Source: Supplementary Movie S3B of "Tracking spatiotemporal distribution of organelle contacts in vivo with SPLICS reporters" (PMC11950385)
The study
The authors use SPLICS, split-GFP reporters that fluoresce where two organelles come close together, to follow four kinds of organelle contact site over time in zebrafish neurons, Drosophila wing neurons and mouse motor neuron-like cells.

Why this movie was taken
It is one of four raw time-lapse recordings, one per contact type, in live mouse NSC-34 cells transfected with a reporter and differentiated into motor neurons for 48 h with low serum and retinoic acid. By its letter, matched to the figure panels, it shows the short-range lysosome-mitochondria reporter (SPLICS-S-P2A LY-MT); the file's own caption does not name the probe. Green is reconstituted GFP, and each dot is taken as a contact site. Single panel, confocal, 63x objective, aimed at axons. The methods give a frame interval under 6 s for 2 min (24 frames here). No clock or scale bar is printed.

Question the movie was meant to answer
Do the labelled contact sites change position over time, and if so which ones, how far, how fast and in which direction?

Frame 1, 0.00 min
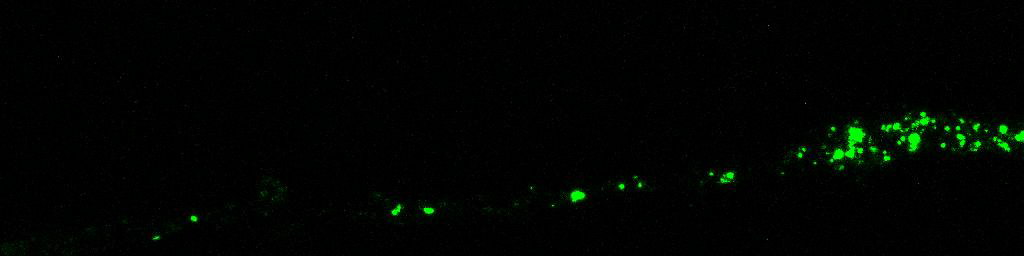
A differentiated NSC-34 motor neuron-like cell is reporting where lysosomes lie against mitochondria, assuming the probe is SPLICS-S LY-MT. One GFP fragment sits on each organelle, and in this short-range version they are designed to join only where the membranes come within roughly 4 nm (PMC10876553). In other cells, such contacts are tethered partly by Rab7, help set sites of mitochondrial fission, and pass calcium and lipids. In neurites, kinesins and dynein carry both organelles along microtubules, so a moving dot would suggest that a lysosome and a mitochondrion travel as a tethered pair, while a still one would suggest an anchored pair. Because split GFP reassembles slowly and hardly separates once joined (PMC7714769), two minutes should reveal the movement of existing contacts better than their birth or loss.

At the start, contacts are unevenly distributed. They crowd the thick region, probably the soma or proximal neurite, as small separate puncta plus a few large, saturated masses that are probably several unresolved contacts or clustered organelles. Along the thin process they are sparse, lying singly or in small groups with long gaps between them, which makes individual displacements easier to follow there. A few much dimmer puncta and a faint haze also lie along the process; the haze may be unresolved or out-of-focus signal. Neither motion nor direction can be judged yet.

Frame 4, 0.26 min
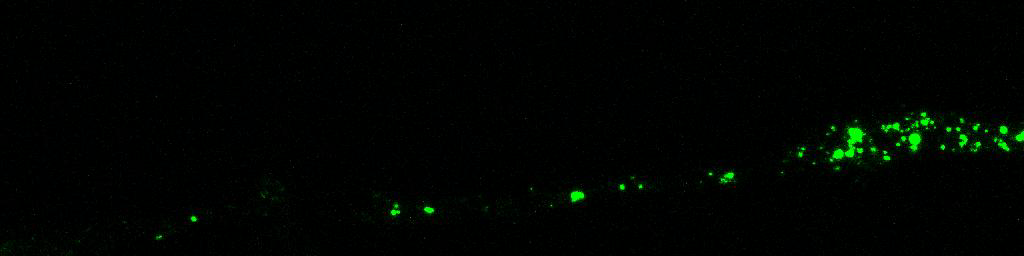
Most lysosome-mitochondria contacts along the process stay put over these 15 seconds, so the organelle pairs there are probably docked or held in place by the cytoskeleton. The striking exception is a dim punctum between the midway contact and the large mass. It sits still for the first 5 seconds, then runs away from the thick region, covering in the next 10 seconds nearly four times the width of the second most distal contact. If that contact is about a micrometre wide, the run averages roughly 0.35 µm/s, which fits a pair, or a single vesicle, pulled outward by kinesin. Its faintness leaves open whether it is a true contact.

Among the bright contacts, the most distal one shifts about its own length toward the thick region within the first 5 seconds, pauses, then slips partway back while its nearest neighbour stays still, so drift of the whole cell cannot explain it. A short reversal like this fits opposing pulls by dynein and kinesin on a tethered pair, although a loosely held pair jostled by the cytoplasm would look similar.

In the small cluster proximal to them, a merged spot resolves into two puncta that remain side by side, probably existing contacts that have shifted or rotated apart. In the thick region, puncta jiggle and the large masses hold their places.

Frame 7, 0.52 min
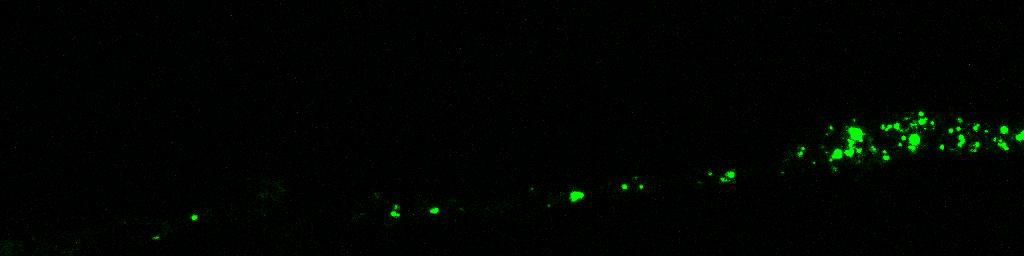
The dim punctum between the midway contact and the large mass is still running away from the thick region, the longest transport seen so far. It advances in every step, covering about three widths of the second most distal contact in 15 seconds, or roughly 0.2 µm/s if that contact is a micrometre wide. Persistent one-way travel fits kinesin, assuming the thick region is the soma and microtubules point outward.

The midway lysosome-mitochondria contact now creeps the opposite way, toward the thick region. It advances a little in each of the three steps, covering roughly half its own length, while the small cluster just distal to it and the large contact proximal to it stay put. Cell drift or stretching therefore cannot easily explain it. Dynein pulling a tethered pair could, but it moves far slower than typical motor runs in axons, so drag, partial anchoring or slow movement of the underlying mitochondrion is likely.

The most distal contact keeps slipping away from the thick region, extending its earlier reversal, and a faint contact just distal to the large one edges the same way, so pairs along one process move independently and in opposite directions. Another contact, proximal to the large one, makes a single short hop toward the thick region, then stops. The crowded contacts in the thick region mostly jiggle in place.

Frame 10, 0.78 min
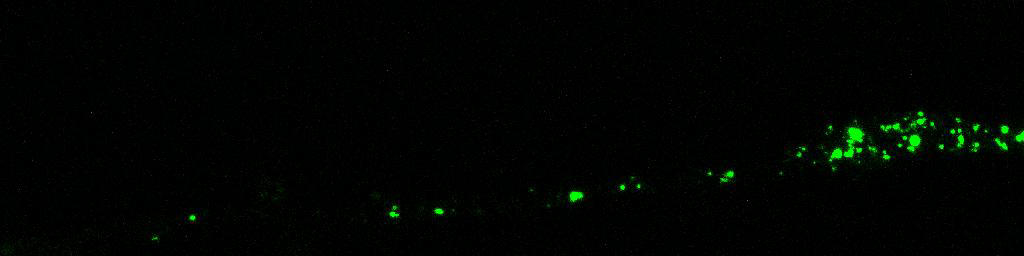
The midway lysosome-mitochondria contact is still working its way toward the thick region, but now in fits and starts. It steps forward, slips partway back, then advances again, for a net gain of roughly half its length. The steady creep noted earlier was therefore only part of a stop-start path. Its average pace is still far below typical motor runs, so dynein is probably pulling against kinesin, an anchor or a stretchy mitochondrial link, although jostling by the cytoplasm could produce the single back-step.

The dim punctum that had been running outward meets it from the proximal side. It moves about one more contact width in the first 5 seconds, then stops just beside the midway contact and stays there. Its run covered roughly eight widths in half a minute before this halt, so an outward motor run can end where another organelle pair sits, perhaps by crowding or capture.

Two neighbouring contacts proximal to the large, nearly still mass slip slightly away from the thick region, almost in step. They may sit on one mitochondrion or a shared stretch of cytoskeleton. The second most distal contact also edges outward, while the most distal one nearly stops. Mobility therefore seems to switch on and off for individual pairs. In the thick region, contacts mainly jiggle, and one curved cluster becomes more compact without travelling.

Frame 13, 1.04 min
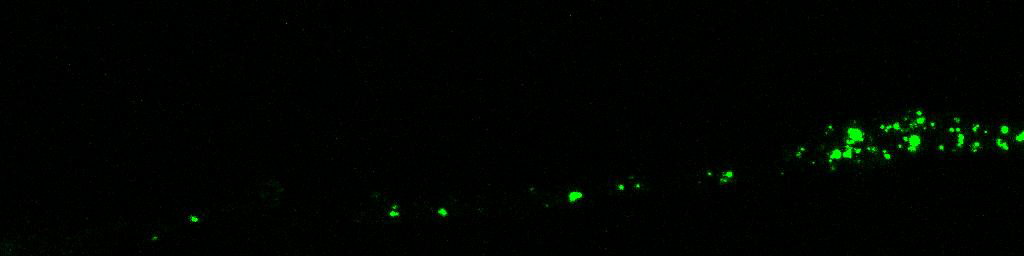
The midway lysosome-mitochondria contact resumes its steady advance toward the thick region, moving in small forward steps with no visible slip back and gaining a little under half its length. Three successive intervals with net gain in one direction make random jostling less likely and favour a biased pull, probably by dynein on a tethered pair. The cluster distal to it and the large mass proximal to it nearly hold their places, so the process itself is not being drawn in. The pace remains slow, consistent with drag or a partial anchor. As it advances, the dim punctum that had halted beside it can no longer be told apart; it may now lie against the midway contact or have left the focal plane.

The second most distal contact sits almost still, then hops toward the thick region in the last step, reversing its earlier outward slip. The most distal contact ends near where it began. The two contacts proximal to the large mass keep slipping outward, but more slowly, as if on a slowly shifting stretch of the process rather than in motor-driven runs. Contacts in the thick region mainly jiggle, as expected for crowded or anchored organelles.

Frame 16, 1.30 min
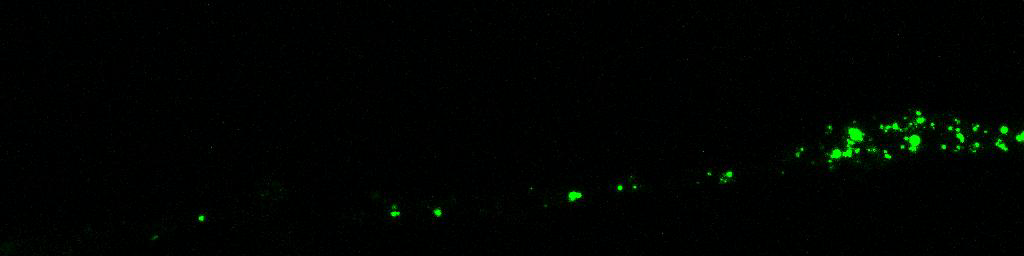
The second most distal lysosome-mitochondria contact now makes the fastest proximal run of this sequence, extending the hop that began at the end of the last interval. It advances slightly more than its own length in about 5 seconds, slows, then slips back about half a length. If the spot is roughly a micrometre wide, that burst averages about 0.2 µm/s, within reach of dynein-driven movement with pauses. The slip back suggests kinesin pull, elastic recoil from an anchor, or motor detachment.

The midway contact also reverses. It hesitates, then drops back toward the distal end by about half its length. The cluster between these two contacts stays still, so this is not cell drift. Its reversal weakens my earlier case for a sustained dynein bias, as the pair may instead be switching direction or held on a stretchy link. The most distal contact and the large mass remain in place, and the crowded contacts in the thick region only jiggle.

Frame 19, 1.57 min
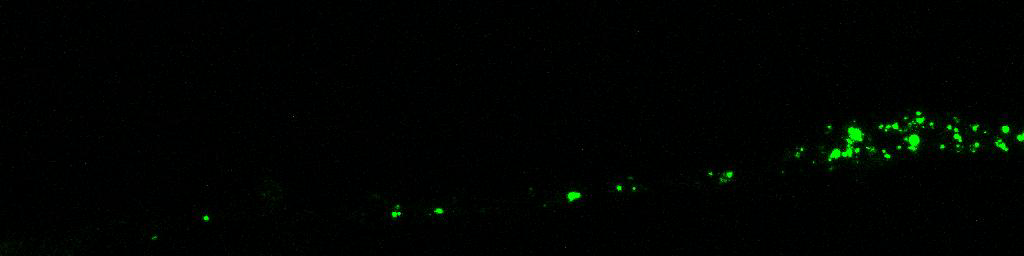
The second most distal lysosome-mitochondria contact recovers from its slip and heads toward the thick region again. It advances a little more than its own length over two steps, slower in the second, then drops back by roughly a third of a length. This repeat of run and recoil favours an intermittent dynein-driven pull on a tethered pair, opposed by kinesin or an elastic anchor. If the spot is about a micrometre wide, the advance averages roughly 0.1 µm/s, slower than its previous burst.

The midway contact, by contrast, has stalled. It lengthens slightly along the process without travelling, perhaps as the organelle pair rotates or unresolved contacts separate. The most distal pair edges proximally and returns, while the large mass and the contacts proximal to it hold still.

In the thick region, one small contact beside a large mass creeps distally by about two-thirds of its width while neighbours mostly jiggle, so crowding there does not immobilise every pair.

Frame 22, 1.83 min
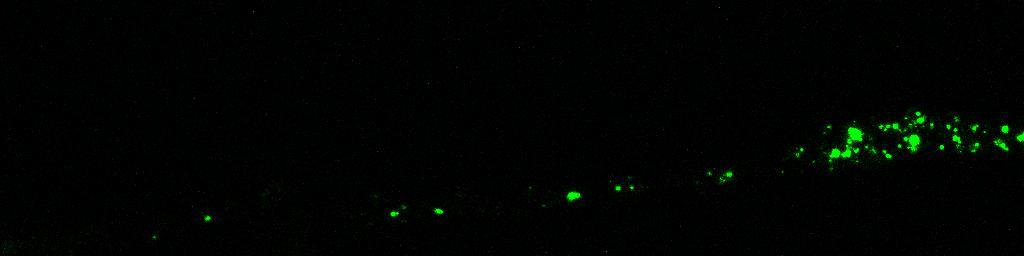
Most lysosome-mitochondria contacts stay anchored in this interval, and the second most distal one makes the clearest move among the bright contacts. It drifts very slightly outward for two steps, then hops toward the thick region by about a third of its width in the last 5 seconds. This is another inward move after a pause or slip, which fits intermittent dynein pulling, although this hop is shorter than the earlier bursts and a loose tether could still contribute.

In the cluster just distal to the midway contact, the fainter of its two puncta separates from its bright neighbour and shifts inward by about its own width, while the neighbour holds still. An existing contact has probably moved on its own organelle pair or swung around a shared one. In the gap between that cluster and the midway contact, a dim punctum flickers into view and appears successively farther out, possibly another outward mover, though too faint to follow with confidence. The midway contact remains stalled.

The two contacts proximal to the large mass slip slightly outward together again, the smaller one about twice as far, so a shared, slowly shifting stretch of the process is as likely as a shared mitochondrion. The most distal contact continues to fade without travelling. It has lost about three quarters of its signal since the start, whereas its neighbour has lost about a third, so bleaching alone does not explain it; a slow change of focus could, and separation should not be inferred.

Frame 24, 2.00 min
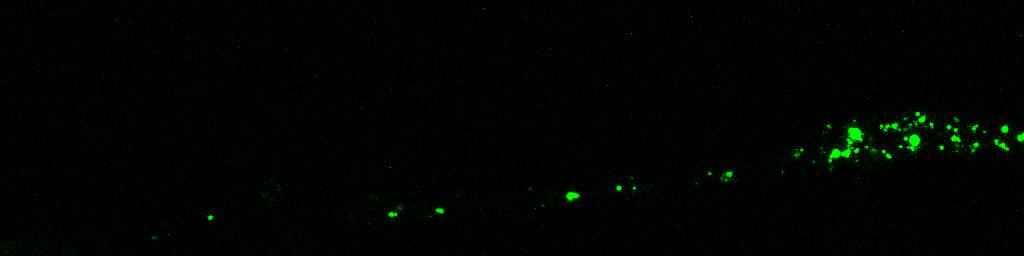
The second most distal lysosome-mitochondria contact keeps moving toward the thick region, gaining about a third of its width, mostly in the first 5 seconds. It continues its last hop without recoil, and the earlier steps add up to a net inward gain of slightly more than two widths since about one minute. That favours intermittent dynein pulling over random jostling, although motors were not imaged.

Of the two contacts proximal to the large mass, the smaller moves inward by over half its width while the larger barely shifts, so their gap widens. This weakens my idea that they share one rigid mitochondrion; separate organelles or a flexible link now fit better. The faint satellite distal to the midway contact dims and slips back outward, as a loosely tethered pair might. A dim punctum is again visible in the gap between them, now close to the midway contact, perhaps the same outward mover returning, but its identity is uncertain.

The midway contact and large mass nearly hold position, and the thick region mainly jiggles. Over two minutes, most contacts stay anchored and the few bright movers travel short, stop-start distances. The one sustained run was made by the dim punctum that travelled outward during the first 40 seconds.

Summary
In this differentiated NSC-34 cell, split GFP marks close lysosome-mitochondria appositions, assuming the probe is SPLICS-S LY-MT. Contacts crowd the probable soma or proximal neurite and lie sparsely along the process. Most stay near their starting places for two minutes, as expected if the organelle pairs are docked or confined. In human neurons, lysosomes and mitochondria in contact also move less (PMC7985376).

Three movers stand out. A dim punctum proximal to the midway contact runs outward from about 0.1 to 0.6 min, covering roughly eight widths of the second most distal contact, then halts beside the midway contact and is lost from view. The midway contact advances somewhat more than its own length toward the thick region by 1.04 min, slips back, then stalls. The second most distal one barely shifts until about 1 min, then travels inward in bursts and pauses, gaining two widths or slightly more by 2.00 min. Neighbours stay behind, so whole-cell drift cannot explain these moves. Kinesin fits the outward run, and intermittent dynein pulling against kinesin or an elastic anchor fits the inward ones, but motors were not imaged.

Slower changes also emerge: the large mass creeps outward by about a third of its length, and a faint contact just distal to it drifts outward by about two of its own widths. In the thick region contacts mainly jiggle, but one faint contact at its distal edge creeps outward by about a dozen of the same small steps, mostly in the first minute.

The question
Partly answered. A minority of labelled contacts clearly change position. The farthest and fastest is the dim outward runner. The second most distal gains about two widths inward, mostly between 1.04 and 1.57 min, continuing to 2.00 min. The midway contact gains slightly over one length between 0.26 and 1.04 min, slips back about half a length, and stalls. The large mass, the faint contact beside it and the two contacts proximal to it drift slowly outward by differing amounts. Most others show little net travel.

If the second most distal contact is about 1 µm wide, the runner covers about 8 µm at roughly 0.25 µm/s, peaking near 0.35 µm/s, and the fastest step of a bright contact is roughly 0.2 µm/s. In primary motor neurons, signalling endosomes travel at about 1.5 µm/s, while about half the mitochondria and most lysosomes are stationary (PMC7054680). Without a scale bar, absolute distances and speeds remain estimates. Inward means toward the presumed soma. Movement occurs in both directions, and one cell cannot establish a general bias.

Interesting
First, the only sustained run is made by one of the dimmest puncta, while bright contacts barely travel. A small contact may leave a pair free to move, or the punctum may be a vesicle with weak signal and no mitochondrion. I am confident of the run, not of its identity. Co-imaging both organelles would test this.

Second, the second most distal contact stays lit while travelling, fading no more than most others, which bleach by about a third to a half. This suggests that a lysosome and mitochondrion move as a tethered pair. I am moderately sure of the movement, less of the tether, because reassembled split GFP can itself hold membranes together (PMC7714769). A reversible contact reporter and dynein inhibition would test this.

Third, mobility is individual and switches on or off: the bright part of the cluster just distal to the midway contact holds its place while contacts on either side move. Local anchoring, perhaps by syntaphilin, which ties axonal mitochondria to microtubules (PMC4930613), could explain this. I am confident of the pattern but not the cause. Syntaphilin knockdown with mitochondrial imaging would test it.

